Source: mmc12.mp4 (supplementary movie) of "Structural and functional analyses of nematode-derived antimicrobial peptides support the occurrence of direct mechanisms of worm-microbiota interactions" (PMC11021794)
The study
The authors search proteins released by gut-dwelling parasitic worms for candidate antimicrobial peptides, make two in yeast (Hmet from Haemonchus contortus, Tsap from Teladorsagia circumcincta) and test them on bacteria.

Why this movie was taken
To follow single Bacillus subtilis cells before, during and after exposure to one recombinant peptide. Which peptide is unsure, and an untreated control cannot be excluded. Phase contrast, no fluorescent marker, 37 °C. One trench of a mother-machine chip is shown: 1 µm wide, closed at one end, holding a single line of cells, with offspring removed at the open end. Medium flows past and reaches cells also through shallow side trenches. Stated schedule: LB medium for 90 min, peptide in LB for 180 min, then LB again. A printed label names the medium (LB in first and last frames). Images every 1 min by the methods; clock 0 to 960 min; many frames may be duplicates. Scale bar 2 µm.

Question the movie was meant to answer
Do growth, division or integrity of individual cells change over time, and if so when and where in the trench?

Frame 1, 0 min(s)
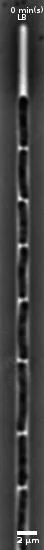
This is a single-file lineage of *Bacillus subtilis*, Gram-positive rods that lengthen by inserting new peptidoglycan along their side walls and divide by building a septum near mid-cell. FtsZ positions the septum, and autolysins then split it to free the daughters. In the trench, growth should push the line toward the open end, where flow removes offspring, while side trenches help feed the deeper cells. The experiment probably asks whether a worm-derived peptide interrupts this cycle. Cationic antimicrobial peptides commonly bind anionic envelope polymers and lipids and can permeabilise the membrane; lysis would appear as loss of phase-dark cytoplasm, arrest as halted elongation. The peptide's identity, and even its presence, is uncertain here.

Under LB, the cells look intact: all are uniformly phase-dark, as expected of dense, retained cytoplasm, with none pale or ghost-like. Seven complete cells and part of an eighth are visible, roughly 4.5 to 7.5 µm long, a spread consistent with unsynchronised stages of the cycle. Bright gaps mark separated neighbours, although unsplit septa could be hidden within the longer rods. About 7 µm of trench is cell-free beyond the first cell, apparently at the closed end, so that cell has room to move or grow inward. One frame cannot show growth rate.

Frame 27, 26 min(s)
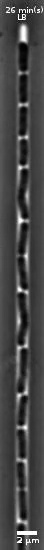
The cells are growing and dividing fast in LB, giving a healthy baseline. The innermost cell lengthened from about 5 to 6.6 µm by 8 min, when a faint mid-cell septum appeared. It had two daughters by 12 min; both were septating by 22 min and yield four cells of about 3 µm now. The lineage's combined length rose about 2.4-fold, a doubling time near 20 min without obvious slowing.

Division is outpacing elongation: 13 complete cells are now visible, mostly 2.7 to 5.6 µm. Probably septa already present in the long rods are being completed, or cells are adjusting their division size. Two longer cells bend near mid-length, perhaps hinging at septa under compression.

The line first slipped outward, then its inner end advanced about 7 µm by 16 min and stopped, leaving about 2 µm free. Later growth went toward the open end, so something probably blocks the inner pole. No cell lost phase-dark cytoplasm.

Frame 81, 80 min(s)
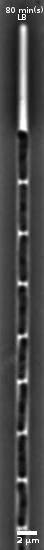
The cells keep up rapid, steady growth in LB, before any labelled peptide exposure. The innermost cell lengthened from about 2.9 to 5.4 µm by 44 min and carried a faint mid-cell septum by 52 min, at a combined length of about 7.4 µm. The inner daughter repeated this cycle, septating by 72 min. Elongation still doubles length about every 18–21 min, so division now keeps pace with growth. Closely related inner cells septate almost together, probably because little time has passed since their common ancestor.

The inner pole held its place until 72 min, but by 80 min the file had slid outward about 9 µm. The leading cells keep their order and have the lengths expected from continued growth, with no ghost left behind, so displacement explains the empty space better than lysis. Changing flow or pressure may have pulled them. A transient gap behind the innermost cell at 36 min shows that neighbours can separate. Whatever stopped inward movement does not anchor the cell.

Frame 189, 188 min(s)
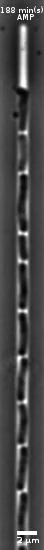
The cells keep growing well into the labelled AMP exposure, then the innermost ones stall abruptly. The label changes at 90 min, so this is not an untreated record, though the peptide remains unnamed. Until about 166 min the rods stay phase-dark and double in roughly 20–22 min, only slightly slower than before. Some divisions become uneven: a cell of about 2 µm lies beside a 4.3 µm sister by 166–170 min.

From 170 to 188 min the inner four cells lengthen only about 5–30%, and the fifth and sixth about 40–45%, while the seventh nearly doubles. The second cell fades steadily from about 170 min and is grey by 188, and the innermost pales over part of its length. Partial loss of cytoplasm through a damaged envelope is likely, but neither has become an empty ghost.

The inner pole is hooked and stays about 10.7 µm from the closed end from 80 to 184 min, then moves inward about 4.4 µm by 188. Its own growth is too slow for this. A catch giving way, with a push from outer growth or a flow change, could explain it.

The delay of more than an hour argues against immediate, wholesale permeabilisation; slow delivery or accumulating damage could explain it. Why deep cells suffer first is unclear: side-trench supply or local starvation may contribute.

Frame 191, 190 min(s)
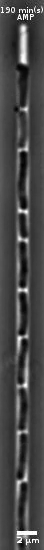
The file now seems split into nearly arrested deep cells and still-growing outer cells. Over two minutes the four innermost rods stay within about 0.1 µm of their lengths (roughly 4.5, 4, 6.2 and 2.9 µm), whereas the seventh to ninth each gain about 0.3–0.4 µm. That is about 7–8%, the gain expected from an 18–20 min doubling. The interval is short, so the gradient is suggestive rather than proven.

The inner pole moves inward about 2.4 µm, but the outer end of the ninth cell moves only about 1 µm. Growth of the seventh to ninth cells supplies about 0.9 µm, some 40% of the advance, and pushes the stalled cells ahead; the remainder may be passive or come from growth beyond view.

The second cell remains grey without shrinking or emptying, consistent with stable partial loss of cytoplasm. The innermost cell is still largely phase-dark, and nothing lyses. Deep cells may be more damaged or poorly fed.

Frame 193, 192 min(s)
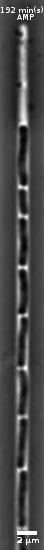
The two innermost cells lyse, the first clear deaths in this file. At 190 min one was still largely phase-dark and the other grey; now both spans are bright, so their dense contents have escaped within about two minutes. They seem to have burst in place rather than been swept away. A bright junction and its adjacent dark spot persist about 4 µm inward of the third cell, the second cell's former length, and have moved about 2.5 µm with the file. Collapsed envelopes probably remain, and the new dark clump near the closed end may be expelled material.

The grey state was therefore a prelude to lysis, not stable partial loss as I suggested. Membrane damage could have led to failure of the wall; in *B. subtilis*, loss of membrane potential is known to unleash autolysins. Phage or starvation-induced lysis remains possible.

The third to fifth cells stay phase-dark but barely lengthen, while the seventh and ninth gain about 8%, extending the inner-outer growth gradient.

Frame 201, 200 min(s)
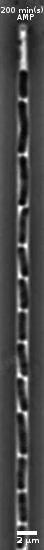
The third cell lyses between 194 and 196 min, so the deaths so far run outward from the closed end. The 2.8 µm cell that was behind it now leads, and the following lengths fit the previous order with only that 6.2 µm rod missing. It was still phase-dark at 194 min, so visible greying is not a necessary warning, or it passes too quickly to see.

The surviving fourth to sixth cells remain dense but lengthen only a little, the fifth and sixth about 8% in eight minutes. The seventh to ninth gain about 35%, a doubling time near 18 min, and each divides, as does the tenth. This strengthens the growth gradient and shows that the outer cells still build wall and septa under AMP.

The file advances about 12 µm into the lysed cells' space. Growth of the visible outer cells supplies roughly half; growth farther out could supply the rest. Ghosts are probably crushed or cleared through the side trenches. Stalling apparently precedes lysis, but local peptide damage, starvation and phage remain unresolved.

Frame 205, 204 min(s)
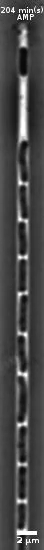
The fifth and sixth cells lyse together within two minutes. Both are dense and phase-dark at 202 min, about 5.2 and 4.9 µm long, but by 204 min only bright space and small specks, probably envelope debris, lie between the fourth and seventh-lineage cells. The short fourth cell nearest the closed end is still dense at about 2.8 µm, so these deaths skip a cell and break the inside-to-outside order. Membership of the stalled group predicts death better than exact depth.

Outer cells keep elongating by about 8% in two minutes, a doubling time near 18 min, and push roughly 4.6 µm into the vacated space. The fourth cell, which moved inward by 202 min, then stays put, as expected once lysis removes the turgid cells that pushed it.

Synchronous lysis suggests shared local damage or a common history; autolysins or phage released by dying neighbours remain possible. The fourth cell's integrity does not show that it is viable.

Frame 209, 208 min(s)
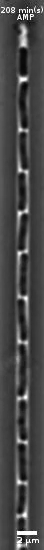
The outer lineage refills the space left by the lysed pair, while the cell nearest the closed end remains intact but arrested. That survivor stays about 2.8 µm long and does not move, even with free space beside it until the file arrives, so crowding cannot explain its arrest. It is evenly phase-dark, so its envelope still holds its contents; whether it is dormant or dying is unclear.

The leading outer cell advances about 5.8 µm and closes the gap by 208 min. Elongation of the visible cells supplies roughly three quarters of this; growth farther out probably supplies the rest. No remnant visibly blocks the way, and specks beside the trench at 206 min, gone by 208 min, may be debris leaving through side trenches.

The outer cells each gain about 7–14% in four minutes, a doubling time near 25 min, so growth may be slowing slightly from the earlier 18 min. None divides or lyses. Growing cells now occupy the depth where their neighbours died, so their fate can help separate local conditions from inherited damage.

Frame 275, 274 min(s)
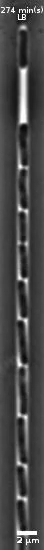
The outer lineage keeps growing through the rest of AMP exposure in the zone where its neighbours died, so depth alone does not kill. From 208 to 220 min the leading outer cell, 4.6 µm long, grows and yields two daughters totalling about 6.9 µm. Later doubling takes roughly 20–26 min, with repeated septation and no visible lysis. The earlier deaths therefore more likely reflect shared damage or a passing local stress; tolerance among the survivors is possible but untested.

The innermost survivor is pushed to the closed end by 220 min, then lengthens slowly, from 2.8 to about 3.8 µm overall, without dividing. It is thus severely slowed, not permanently arrested as I suggested. Its initially very dark cytoplasm now resembles its neighbours', perhaps through dilution during regrowth or partial loss of contents.

The 5 µm gap beside it, open by 274 min under LB, is not a lysed cell: the outer cells' order and lengths match growth since 264 min. The file has slid outward, perhaps with pressure changes at the medium switch.

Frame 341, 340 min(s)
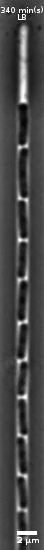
The innermost survivor of the AMP-damaged group dies under LB, so removing the peptide does not rescue it. Its cytoplasm pales steadily from about 276 to 314 min, while its outline lengthens from about 4.0 to 4.6 µm. The pale but still outlined cell then empties within two minutes, by 316 min, leaving bright space with faint texture that is probably a collapsed envelope or debris. Fading far exceeds what 15% elongation would dilute, so slow leakage is more likely than the regrowth I allowed for earlier. The wall probably yielded or kept growing around a leaking membrane until it failed abruptly. With free space beside the cell, crushing cannot explain its death; delayed injury or autolysin activity could.

The outer lineage stays dense, with no visible lysis, and repeatedly septates. Its doubling time is near 27 min just after the switch, then about 18–23 min, close to the baseline, which is consistent with recovery. Most growth goes toward the open end; the leading cell advances about 2 µm only by 340 min.

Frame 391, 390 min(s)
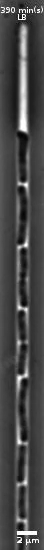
The surviving lineage keeps growing and dividing in LB at its pre-peptide pace, so about two hours after the switch it shows no sign of delayed injury. The leading cell lengthens from about 4.1 to 5.4 µm by 348 min, divides by 356 min, and its inner daughter reaches 5.8 µm with a mid-cell septum at 372 min. The next daughter grows from about 3.9 to 5.1 µm by 390 min. These steps give doubling times of roughly 17–22 min. Cells further out also septate and stay phase-dark, with no visible lysis, so these descendants support recovery or escape from damage, though not proven resistance.

The 2.7 µm more empty space at the closed end comes from the file sliding, not death: it slips outward, partly rebounds, then slips again, with cell order intact. From 372 min the inner pole holds still while growth goes outward, probably because friction or an obstruction restrains it. A faint crossline near the dead survivor's position stays fixed and is probably leftover envelope.

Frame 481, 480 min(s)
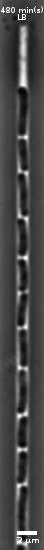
The recovered lineage sustains full-speed growth more than three hours after the switch back to LB, so delayed peptide injury looks increasingly unlikely in these descendants. The cell keeping the innermost pole completes about five divisions in 90 minutes; following it and its daughters gives doubling times of roughly 18–21 min, matching the pre-peptide pace. Cells farther out also divide and stay phase-dark, with no visible lysis.

The inner pole holds its place through 472 min while growth exits outward. It rests about 10.7 µm from the closed end, the same depth at which the pole hung before the deaths under AMP. Its hooked tip and the leading cell's bends suggest that it is caught on a fixed feature, perhaps the trench wall or a side opening. By 480 min the pole has advanced about 4.3 µm and the cell has straightened. Elongation of its four visible descendants totals about 7.5 µm, so growth alone could drive the advance once the catch gave way, although pressure may help.

The crossline I called fixed shifts outward by 464 min, suggesting loose envelope debris rather than an anchored remnant.

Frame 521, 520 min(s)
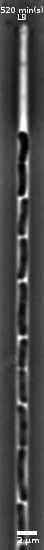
The innermost branch of the file slows after more than three hours back in LB, while its close relatives keep growing. The leading cell lengthens normally from about 4.9 to 7.2 µm by 492 min, with a mid-cell septum, and has two separate daughters by 500 min. Its inner daughter then gains only about 15% by 512 min (4.9 to 5.6 µm), whereas the sister gains over 40%. By 520 min the slow cell has septated at a combined length of about 6.5 µm, a doubling time of roughly 45–50 min since 500 min. Cells farther out still double in about 18–23 min.

The slow branch also looks darker than its neighbours, suggesting that its cytoplasm is denser, perhaps because wall expansion lags behind biosynthesis. A stress or competence-like state, or poor local supply, is possible. My statement that the recovered lineage keeps full speed now needs this exception; a similar slowing without peptide in the medium also weakens the case that AMP alone caused the earlier stalling.

No cell lyses: the roughly 4.4 µm of extra space comes from back-and-forth sliding, with cell order intact.

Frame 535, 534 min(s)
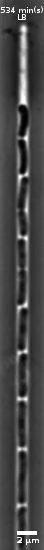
The slow inner branch has now nearly stopped growing, and both daughters share that state. In 14 minutes they lengthen from about 3.1 to 3.2 µm and 3.3 to 3.5 µm, while the next three cells or their daughters gain 60–65%, doubling in about 20 min. My 45–50 min doubling time therefore caught a decline toward arrest.

The stalled pair still finishes separating: the septum becomes a clear gap by 532 min, so autolysins can probably still split wall already built. Both stay evenly phase-dark and darker than their neighbours, so their contents are retained and nothing has lysed.

The third cell septates and keeps growing where the second had stalled, which weakens poor supply at that depth and favours an inherited state, perhaps a stress or competence-like programme, or early prophage induction. The inner pole holds until 528 min, then advances about 2.6 µm, pushed mainly by growing neighbours. The same dense, stalled look preceded some earlier deaths, but lysis need not follow.

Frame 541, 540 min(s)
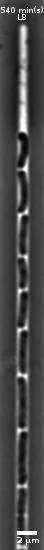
The stalled inner pair resumes growth, so its near-arrest was reversible. In six minutes the innermost cell lengthens from about 3.15 to 3.55 µm (13%) and its sister from about 3.4 to 4.1 µm (20%), whereas each had gained only a few per cent in the preceding 14 minutes. The sister nearly matches the outer cells, which gain 20–25% and double in about 19–23 min. The innermost still lags.

Both remain dense and phase-dark, so wall expansion may be catching up with cytoplasm accumulated during the stall. This weakens my suggestions of competence or prophage induction and favours a brief stress response, cause unknown. Further out, two faint septa become clear gaps by 538 min, and nothing lyses.

The file slides outward about 2.7 µm by 536 min, far more than the inner cells' growth, and faint debris ahead of it shifts too, suggesting flow or pressure. The inner pole then holds still while growth exits outward. It sits about where it was before its recent advance, so depth alone did not impose the stall.

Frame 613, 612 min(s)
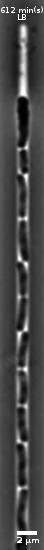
The stalled inner pair recovers only partly and loses its rod shape, so the brief, reversible stress I proposed looks too mild. Two poles bulge by about 552–560 min: the inner pole of the first cell and the outer pole of the second. The first cell lengthens from about 3.5 to 6.4 µm by 576 min, a doubling time near 40 min, and has two daughters, each about 4 µm, at 588 min. The inner daughter is dark and roughly a quarter wider than its neighbours. Both gain only about 15% by 600 min, while cells farther out still double in about 20 min.

The second cell's swollen outer half separates by 570 min and returns to a 20 min pace. It carries its broad, dark pole toward the open end while new, slimmer wall appears behind it. The same pair thus yields a failing branch and a recovering one. Side-wall synthesis has probably lost its balance with rod-shaping by the MreB machinery; a wall defect or dense, stressed cytoplasm is possible. The inner daughter's width persists after its pole moves about 2.7 µm inward, which argues against a local trench shape.

Between 606 and 608 min its 4.5 µm sister is replaced by a 2.3 µm rod with gaps at both ends. Outer cells match their expected growth, so half of that sister was probably lost after division, perhaps by lysis, though no ghost is visible.

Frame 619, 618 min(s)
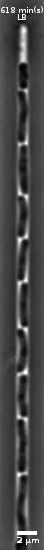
The swollen innermost cell dies within two minutes, more than five hours after LB returned. It is dense and about 5 µm long at 612 min but gone by 614 min, leaving bright space and no clear ghost. Lysis is the best explanation: its neighbours blocked the way to the open end, and the side trenches are shallow. Its loss of rod shape suggests a weakened wall that finally gave way under turgor, perhaps helped by autolysins or a prophage's lytic enzymes.

The short, dark rod behind it, probably what remains of its sister, now leads but stays near 2.5 µm from 614 to 618 min. Cells behind it lengthen about 16–30% in six minutes, so the defect seems confined to this branch and is probably inherited. Their growth supplies most of the 8.6 µm advance that carries the stalled rod inward.

The recovery I saw at 540 min was therefore only a pause in a decline that proved fatal for this cell; whether AMP began it is unknown.

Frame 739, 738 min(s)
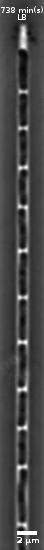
The defective inner branch probably ends here, and its healthy neighbours take over the trench. The dark 2.5 µm rod is pushed against the closed end by 622–624 min without lengthening, and is gone at 626 min. The leader is then the 6.4 µm cell that had been second, now about 6.8 µm with a mid-cell septum. Loss within two minutes from a blocked end makes lysis the best explanation, although no ghost is visible. Dark specks that gather beside the closed end may be envelope debris pushed into the side trenches.

The new leading lineage keeps LB growth: summed daughter lengths give doubling times of about 20–22 min, with a division in each 20-minute interval and no sign of loss. It thrives close to where the defective cell died, so depth alone did not kill that branch, and an inherited defect remains the better explanation. The current leader is somewhat dark, but so were leading cells in LB before any peptide, and its lineage has not slowed; modest darkness at the inner end is therefore not a sign of damage.

The inner pole advances to within about 0.5 µm of the closed end by 694 min, then slips back about 2 µm; most growth leaves outward.

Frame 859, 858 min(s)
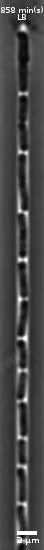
The cell at the closed end again loses its slim rod shape, this time in the lineage that replaced the defective branch. Its inner part is darker and somewhat broader by 818 min, bent at 838 min and roughly a quarter wider than its outer half at 858 min. Earlier swelling preceded arrest and lysis, but here growth has not clearly slowed: matching cells by order, each innermost cell gives daughters totalling nearly twice its length per 20 minutes, such as 2.8 to 5.9 µm by 858 min. Cells farther out keep a similar pace, and nothing visibly lyses.

Recurrence weakens my inherited-defect explanation and restores a role for prolonged residence at the inner end, through poor exchange, confinement or lytic debris. The pole there also persists while partners divide away, so ageing wall or retained damage is possible. Rod-shaping synthesis is probably faltering before elongation does.

The inner pole barely moves until 838 min, then advances about 1.4 µm. Outer rods bend, probably under growth pressure.

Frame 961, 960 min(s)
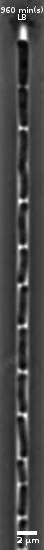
The swelling at the closed end proves survivable: the lineage keeps growing and dividing to the last frame. Innermost cells give two daughters per 16–18 min, for example 4.6 µm by 944 min to 8.1 µm combined by 960 min, a doubling time near 20 min. The broadened wall passes to the outer end of the first cell by 876 min, then the second, fourth and eighth at successive views. That doubling in rank is what division without loss predicts. *B. subtilis* polar wall is known to be nearly inert [PMC7078482], so a deformed pole probably retains its shape while new side wall inserted elsewhere restores slim rods.

My suggestion that rod-shaping was failing was therefore too strong; the defect looks local and transient. The leader is again dark and slightly broad at 960 min, as inner-end cells often are here, and has not slowed.

The 4.6 µm of empty space by 876 min is outward sliding, since the order of lengths is intact; the file is back near the closed end by 912 min. Nothing visibly lyses, and the outer cells stay dense and dividing more than eleven hours after AMP.

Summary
*B. subtilis* rods elongate by inserting side wall and divide by septation, and here their growth pushes offspring toward the open end. In LB the file doubled about every 18–21 min. Under AMP (labelled 90–270 min), growth stayed close to normal until about 166 min. Then the six innermost cells slowed or stalled while their outer neighbours kept doubling. Five of the six lysed: two by 192 min, one by 196 and two by 204. Outer cells refilled the space, with doubling slowing to roughly 20–26 min. The sixth grew slowly, faded from about 276 min and emptied between 314 and 316 min, after LB returned.

The outer lineage regained its earlier pace by about 360 min. From about 500 min its innermost branch stalled, partly recovered and swelled. Half of one cell was lost by 608 min, the swollen cell by 614 and the last dark rod by 626. One swollen descendant recovered and grew outward, and neighbours refilled the inner end. Another swelling at the closed end, at 818–858 min, was survived, and growth continued to 960 min.

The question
Yes: growth, division and integrity all changed, chiefly in the innermost cells. Stalling began near 166 min, lysis came at 190–204 min, and a delayed death came at 276–316 min. Outer cells kept dividing and stayed phase-dark. A second local failure came at 500–626 min in LB.

The movie answers when and where clearly, but only partly whether the peptide is responsible. Stalling came more than an hour into exposure and spared nearby cells, and similar failure recurred without peptide in the medium. A companion trench, also labelled AMP at 90–270 min, kept doubling in roughly 20–24 min near its closed end; its innermost cell faded from about 312 min in LB and emptied at 342, much like the sixth cell here. Its closed-end cell had already broadened and bent in LB before the label changed, so swelling there need not be a peptide effect. Peptide identity, local delivery and an untreated trench are missing. The frames at 166–208, 274–316 and 500–626 min are the most informative.

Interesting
1. Stalled and growing cells lay side by side, and all six stalled cells died, five abruptly and one by fading before it burst. The boundary ran between the daughters of two sister cells, so lineage alone does not explain it. Local damage, poor supply or prophage induction could. The pattern is clear, the cause is not. Dyes for membrane potential and permeability, a prophage-cured strain and a tracer for trench exchange would separate these.

2. Both clusters of stalling followed a period of more than an hour in which the inner pole hung at the same depth, about 10.7 µm from the closed end, apparently caught. Mechanical stress or poor exchange at that site may contribute, or the timing may be chance. The repeated stop is clear, its link to death is a guess. Many untreated and treated trenches, scored by pole position and pole age, would test it and also show whether arrest hours after peptide removal is delayed injury.

3. Broadened poles formed at the inner end travelled outward while nearby rods stayed slim; one passed through cell positions one, two, four and eight. Inert polar wall [PMC7078482] may preserve an old shape. I am fairly sure, because the bulge can be followed through closely spaced frames, and a similar bulge moved outward in the companion trench. Pulse-chase labelling with fluorescent D-amino acids could confirm it.

